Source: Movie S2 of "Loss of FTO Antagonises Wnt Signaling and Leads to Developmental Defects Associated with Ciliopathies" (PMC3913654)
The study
The authors reduce Fto in zebrafish embryos by injecting antisense morpholinos at the 1–2 cell stage, and also use Fto knockout mice and cultured cells, to test what the gene does in development, Wnt signalling and cilia.

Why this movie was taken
It is the fto morphant (knockdown) half of a pair; Movie S1 is the control embryo. It films the Kupffer's vesicle, a ciliated organ needed for left-right asymmetry in zebrafish, at 12 hours post-fertilisation. Fluorescent beads were placed in the vesicle as tracers of its fluid; the authors followed their path and speed with ImageJ. The file is one greyscale panel of 400 frames, 176 by 169 pixels, with no printed labels, clock or scale bar. The caption calls the bead movement real time; the frame interval and scale are not given. The imaging mode of this file is not stated, and the paper does not label structures in the frames.

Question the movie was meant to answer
Do beads inside the Kupffer's vesicle of an fto morphant move, and if so along what path, in which direction and how fast?

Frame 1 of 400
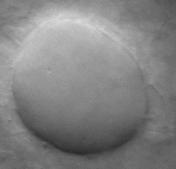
The Kupffer's vesicle has opened into a single, rounded, fluid-filled lumen, so in this fto morphant the organ has formed and inflated despite the knockdown. A smooth, continuous boundary separates the featureless interior from the textured tissue around it. The shading from one side to the other looks like oblique or DIC-type contrast, so it says nothing about the fluid.

The wall is an epithelium derived from dorsal forerunner cells. In normal embryos each cell extends one cilium into the lumen, and in most of them dynein motors drive a rotary beat; about a fifth of cilia stay immotile (PMC4980428). Because the equatorial cilia tilt dorsally and cilia are more crowded dorso-anteriorly, their combined strokes drive a counterclockwise flow, seen from the dorsal side. That flow biases signalling at the vesicle margin: the Nodal antagonist dand5 becomes stronger on the right (PMC4519116), leaving Nodal (southpaw) free to act in the left lateral plate mesoderm.

The cilia are not resolved here, so the beads stand in for them: coherent circling would indicate working cilia, while random jitter or stillness would point to too few, too short or poorly beating ones. One or two faint specks in the lumen could be beads, but a single frame cannot show whether the fluid is moving. Nor does it mark the embryo's axes, so left and right cannot be assigned.

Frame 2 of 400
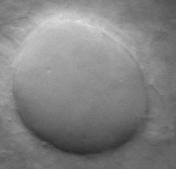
The vesicle's fluid shows no measurable transport over this single frame step. The clearest speck in the lumen, probably a bead, stays in the same place to within about a pixel and is only a little sharper. A second faint speck now shows on the opposite side of the lumen. It could be a bead coming into focus, but it is too close to the image noise to count as movement.

This does not yet mean the morphant's cilia are failing. In normal zebrafish vesicles, cilia beat tens of times per second but carry beads at only roughly several to tens of micrometres per second. If the frames are a small fraction of a second apart, even a bead in healthy flow might shift by a pixel or less. Weak flow, a bead stuck to the wall and normal slow drift therefore remain possible. The lumen keeps its size and outline, as expected over so short a time.

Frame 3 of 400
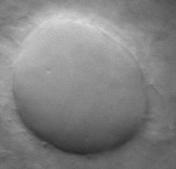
The vesicle's fluid still carries nothing clearly readable: the clearest speck stays essentially where it was, so any flow near it is too slow to detect over two frame steps. The speck now looks more convincingly like a bead. It shows a dark and a bright side in the reverse order to the lumen's own shading, as expected for a solid particle with a higher refractive index than the fluid, in a cavity less refractile than the tissue around it.

The faint second speck across the lumen is gone, which weakens the idea that it was a bead coming into focus; it was probably noise, although a bead leaving the focal plane would look the same. The epithelial wall holds its shape, and the slight sharpening along part of the rim is within frame-to-frame flicker. Weak ciliary drive, a tethered bead and normal slow drift all remain possible.

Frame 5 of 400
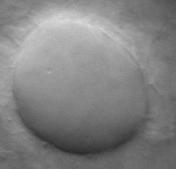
The fluid around the clearest bead still shows no resolvable transport: the bead shifts by no more than about one per cent of the lumen's width over these two frame steps and keeps its paired dark and bright sides. Because it also stays recognisably in focus, there is no sign of it being carried rapidly toward or away from the dorsal or ventral wall.

The comparison is starting to become useful. If this vesicle is a typical 50–70 µm across, a bead carried at 10 µm/s and filmed at about 30 frames per second would move about 1.3 µm in four steps, or two to three per cent of the lumen's width. Both scale and rate are assumptions, so this hints at slow local flow without establishing a ciliary defect. A bead stuck to the wall or sitting in a slow part of a normal vortex would look the same.

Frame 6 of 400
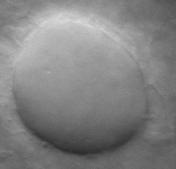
The vesicle's fluid still carries the clearest bead no measurable distance: over this single step its bright side stays in place to within a pixel. Its dark side fades, but fine texture softens across the whole field at the same time, so this is more likely image compression than the bead being carried out of the focal plane.

The bead's stillness cannot yet separate a free bead from a stuck one. If it is about half a micrometre wide in water-like fluid, and the earlier guesses for scale and frame rate hold, thermal jitter would move it only about half a pixel per step. Slow ciliary flow, a bead held at the wall and a quiet part of a normal vortex therefore all remain possible. Directed flow should show up over longer stretches, because drift grows in proportion to time whereas random jitter grows only with its square root.

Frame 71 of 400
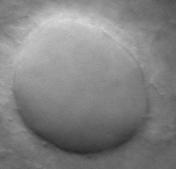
The vesicle's fluid is slowly circling. Since frame 6 the clearest bead has not stayed put: it held its place until about frame 11, then crept anticlockwise as filmed, about 10° round the lumen by frame 39, and faded from focus over roughly frames 35–50. That argues against a bead stuck to the wall; its fading means it was probably carried or diffused in depth.

Two fainter tracers support a shared flow. One just inside the darker wall has moved about 24° anticlockwise since the start and is still visible here. Another, across the lumen, appeared near frame 45 and has moved about 10° the same way. On the earlier assumptions the wall tracer travels at roughly 4–5 µm/s. Jitter could explain much of the first bead's small shift, but not three tracers going round in one sense, so some cilia are probably beating. In wild type, directional flow at five to six somites, close to this age, is still weak at 6.6 ± 3.3 µm/s (PMC5608511), so slowness alone would not show a defect.

The vesicle keeps its size and outline, so the lumen remains inflated without measurable swelling or collapse.

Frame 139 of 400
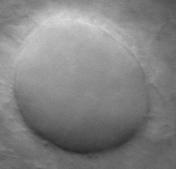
The vesicle's fluid keeps moving the wall tracer the same way round. The small bead just inside the darker wall stalls between about frames 75 and 105, then moves on, covering about 15° anticlockwise as filmed in these 68 frames before fading at about this frame. Averaged from frame 3 it has gone round some 40° at roughly 4 µm/s on the earlier assumptions. Over so long a path thermal jitter would give only a fraction of that distance, so directed flow, presumably from beating cilia, is needed. Its stop-and-go progress could reflect jitter, changing depth or patchy drive near the wall.

The tracer across the lumen moved a few degrees farther in the same sense and was lost by about frame 110. Two fainter specks nearer the vortex centre are too weak to trust. At about 0.3° per frame a full lap would take well over a thousand frames, so even steady flow would not bring a bead back within this movie.

The wall keeps its outline, and its small changes in sharpness are no larger than flicker, so they are not evidence of ciliary beating. The steady lumen fits other work: CFTR-dependent fluid secretion inflates the vesicle (PMC4728361), far too slowly to show here.

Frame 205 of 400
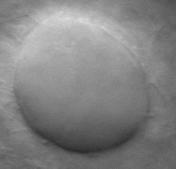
The vesicle's fluid is now carrying a larger tracer. A loose group of specks, each with paired dark and bright sides, came gradually into focus over about frames 150–180 on the brighter side of the lumen, well inside the wall. It is probably a cluster of beads or debris that rose or sank into the focal plane. Its gradual appearance suggests flow with a component in depth, which is expected of a three-dimensional vortex, although a focus shift could contribute.

Once in focus the cluster circles anticlockwise as filmed, about 16° between frames 183 and 205, the same sense as the earlier beads. It still moves locally: one speck shifts about 4° in the ten frames around this one, roughly 6 µm/s on the earlier assumptions. Its parts keep their arrangement fairly well over this stretch, so shared transport fits better than independent jitter.

This makes a stagnant vesicle unlikely: some cilia are presumably beating. It cannot say whether the flow is weaker than normal. The lumen and its epithelial wall are otherwise unchanged.

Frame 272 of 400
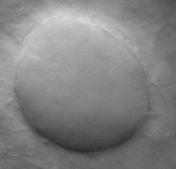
The circling fluid has carried the cluster about another 30° anticlockwise as filmed, along a continuous path from its place at frame 205. The small bright speck now in the lumen is one of the cluster's inner parts, not a new stationary bead. On the earlier assumptions it averaged close to 5 µm/s, and thermal jitter would give only a small part of that displacement.

The thin streak reaching in from the wall is the cluster's outer part. It moves along the wall with the rest, at about twice the inner speck's speed, roughly 9 µm/s, so it is not a cell border, a fold or a still cilium anchored in the epithelium. The difference in pace draws the cluster out. Faster transport near the wall would fit fluid driven by wall cilia, but the two parts may lie at different depths, where speed can also differ.

The vesicle therefore still has directed flow well into the movie. The lumen stays inflated.

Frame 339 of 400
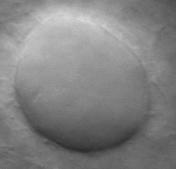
The vesicle's fluid is sweeping the cluster along the wall. The elongated particle just inside the epithelium is the outer part of the cluster seen as a wall streak at frame 272. It has moved about 50° anticlockwise as filmed in these 67 frames, without a break in its path, at roughly 10 µm/s on the earlier assumptions. It still advances over the frames around this one, while the tissue beside it hardly moves. It keeps paired dark and bright sides but changes shape, as expected of a loose clump of beads or debris turning in a shear flow and passing through focus.

The inner part has trailed behind and weakened. At about frames 303–309 it crossed the place where the first bead had sat, moving at about twice that bead's later creep. The first bead's near-stillness therefore does not mark a permanently dead spot; it may have lain at another depth or in a brief lull.

An anchored, immotile cilium is excluded for the streak. Flow along this wall implies cilia that still beat, though not that they beat normally. The lumen stays inflated.

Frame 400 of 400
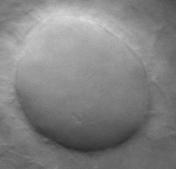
The fluid in the morphant vesicle is still circulating at the end. The cluster followed along the wall at frame 339 has been carried about 60° farther anticlockwise as filmed, with every stage of the path visible, and it advances the same way over the last ten frames. It now lies somewhat nearer the middle of the lumen than at frame 339, so its path is not a perfect circle about the centre.

It travelled nearly two-fifths of the lumen's width in 61 frames, roughly 11 µm/s on the earlier assumptions. Thermal motion would carry even a half-micrometre bead only about 3 µm in that time, and a cluster less, so directed flow is needed, presumably from cilia that still beat. Since frame 183 the cluster has gone almost half way round the lumen.

This argues against a stagnant vesicle. In the paired control movie a free bead also moves anticlockwise as filmed, so nothing here suggests a reversal, provided both were filmed from the same side. Without frame rates and scales for the two, a slowing can be neither shown nor excluded. The lumen stays inflated.

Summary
The Kupffer's vesicle is an epithelial sac whose motile cilia normally drive a circling flow. That flow biases dand5 and Nodal signalling between left and right. Here the morphant's lumen is inflated from frame 1 and keeps its radius to within about half a per cent through frame 400. The cilia are never resolved, so only tracers report on them.

One probable bead holds still in frames 1–11, then creeps about 10° and fades by about frame 50. A fainter bead near the wall moves about 40° by frame 139, and a third moves some 15–20° before it is lost. A loose cluster of beads or debris comes into focus at about frames 150–180 and can be followed to the end. It passes along the wall at frames 272–339 and has gone almost half way round the lumen by frame 400. All of these move anticlockwise as filmed, so some cilia probably still beat.

The vesicle and adjoining tissue drift together by about three per cent of the lumen's width, far too little to explain the cluster's path. At an assumed 30 frames per second, the movie lasts about 13 seconds.

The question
Yes, tracers inside this morphant vesicle move. They follow curved paths round the lumen, all anticlockwise as filmed. The cluster covers about 165° between frames 183 and 400, averaging about 0.75° per frame. Its inner speck moves at roughly 5–6 µm/s and its outer part at 7–12 µm/s, on an assumed scale of about 0.46 µm per pixel and the assumed frame rate. The earlier single beads are slower, about 2–5 µm/s. No tracer completes a lap.

In the control movie a free bead also travels anticlockwise as filmed, while another jitters in place. It crosses about one per cent of the lumen's width per frame, against about 0.3–0.7 per cent for the morphant's cluster. That would be slower flow in the morphant only if both movies share a frame rate, which is not given. True speed, anatomical direction and any defect therefore cannot be judged from this pair. In normal embryos flow is about 6.6 µm/s at five to six somites and 9.8 µm/s at seven to eight (PMC5608511), so the exact stage matters too.

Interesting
1. Flow is uneven. Early single beads circle at about 0.3° per frame and the later cluster at about twice that, with its outer part outpacing its inner part. The inner part also crossed the first bead's site faster than that bead had moved. Patchy ciliary drive, different depths or a change in flow with time could explain this. I am confident of the difference but not of its cause. Tracking many beads at several depths, then labelling cilia with acetylated tubulin, would test it.

2. The lumen inflates despite knockdown. Fluid secretion may therefore be less sensitive to Fto loss than ciliary function is, although partial knockdown is possible. I am sure of the inflation, but not that its volume is normal. Measuring three-dimensional volume and Cftr localisation against controls would test this.

3. The vesicle and its surroundings drift together. The embryo or stage probably shifted; at the assumed rate the drift is several micrometres per minute, which seems fast for tissue morphogenesis. I am confident of the drift but not its cause. Calibrated imaging with yolk and notochord landmarks would separate the two, and bead tracks should be corrected for it.

